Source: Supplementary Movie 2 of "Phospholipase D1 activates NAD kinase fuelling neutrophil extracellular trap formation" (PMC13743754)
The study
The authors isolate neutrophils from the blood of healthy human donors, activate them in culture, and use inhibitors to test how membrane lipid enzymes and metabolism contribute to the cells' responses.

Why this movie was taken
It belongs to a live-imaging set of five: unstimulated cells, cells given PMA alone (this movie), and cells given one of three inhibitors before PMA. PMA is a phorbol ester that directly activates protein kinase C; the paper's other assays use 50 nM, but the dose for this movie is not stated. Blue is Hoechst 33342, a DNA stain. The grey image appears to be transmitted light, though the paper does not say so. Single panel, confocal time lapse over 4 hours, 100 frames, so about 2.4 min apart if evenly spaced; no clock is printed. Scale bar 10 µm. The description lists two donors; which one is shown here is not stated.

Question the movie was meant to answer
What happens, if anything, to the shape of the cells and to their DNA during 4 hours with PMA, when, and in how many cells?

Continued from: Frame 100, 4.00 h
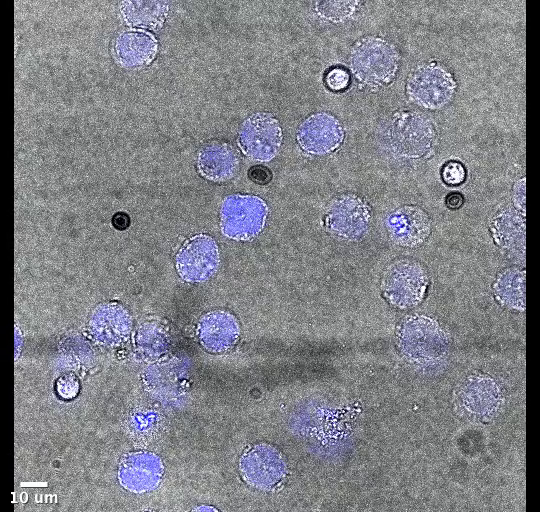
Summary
Human neutrophils exposed to PMA pass through an attached, active phase, chromatin decondensation and, in a minority, probable membrane rupture. Until about 0.7 h they ruffle with almost no net travel and their nuclear lobes rearrange reversibly. Their nuclei then draw into smaller, sharply lobed patches within a thin granular fringe, and by 1.37 h one has clearly loosened its chromatin. About ten to twelve have done so by 1.66 h, roughly 18 by 2.06 h and 20 by 2.42 h. Each cell loses its lobes, fills with DNA, and usually takes on a crisp, circular outline, from 1.70 h onward. Known mechanisms involve granule proteases and histone modification, followed by chromatin swelling after nuclear envelope failure; none is labelled here.

Entry time varies by over two hours, whereas loosening and filling often take under half an hour, so the variable step is probably upstream. Rupture is separately variable: it probably begins near 2.26 h and follows rounding by anything from minutes to 1.7 h, or occurs without it. Temporary rounding before decondensation was reversible and did not mark early death.

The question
Partly answered. The cells go from granular and ruffling to smooth-edged and mostly circular, while their lobed DNA becomes a uniform mass filling the cell; it dims mainly after rounding and, in one step, at probable rupture. The 0.00 and 0.32 h frames show lobed nuclei, 1.37 h the first clear loosening, 2.42 h most cells filled, and 4.00 h the outcome: about 25 of 27 decondensed, about nine probably ruptured and two still lobed. Clear DNA spread outside the cell body is best seen in the coarsely granular cell from 3.11 h. Decondensation and its timing are clear; the NET count is not, because Hoechst cannot report membrane integrity. In the companion movies, unstimulated cells stay round, about 9 µm wide and undecondensed, and cells given DPI before PMA spread but show no DNA-filled cells in the frames compared. This supports a PMA effect that needs an enzyme blocked by DPI, such as NADPH oxidase, but it is one field per condition.

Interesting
1. Nuclei draw in before they loosen, across most of the field. The typical Hoechst footprint falls from about 150 to 120 µm² by 1.5 h; the cell right of the tilted red cell narrows further, to about 100 µm² by 2.42 h, and fills with DNA by about 3.3 h. The cell that shrinks most, right of the former crescent cell, never loosens, so shrinkage is not commitment. In other work PMA-treated cells narrow and gain height before nuclear swelling (PMC10418979), so this may be a change of shape rather than true condensation. Test: z-stack nuclear volumes with actin and lamin labels.

2. The elongated, coarsely granular cell may be a contaminating eosinophil. Its nucleus starts bilobed, it keeps a coarse granule clump through DNA release and never rounds crisply. Eosinophils releasing DNA traps also leave intact granules behind (PMC9301467). This is a guess from one cell. Test: stain for Siglec-8 or eosinophil peroxidase.

3. Circular cells 14–17 µm wide would, if true spheres, hold at least three to four times the volume of the unstimulated cells. They may swell with water or be flattened domes, so readings of them as spheres that have lost adhesion are uncertain. Test: z-stacks, adhesion imaging, a membrane-impermeant DNA dye and altered osmolarity.

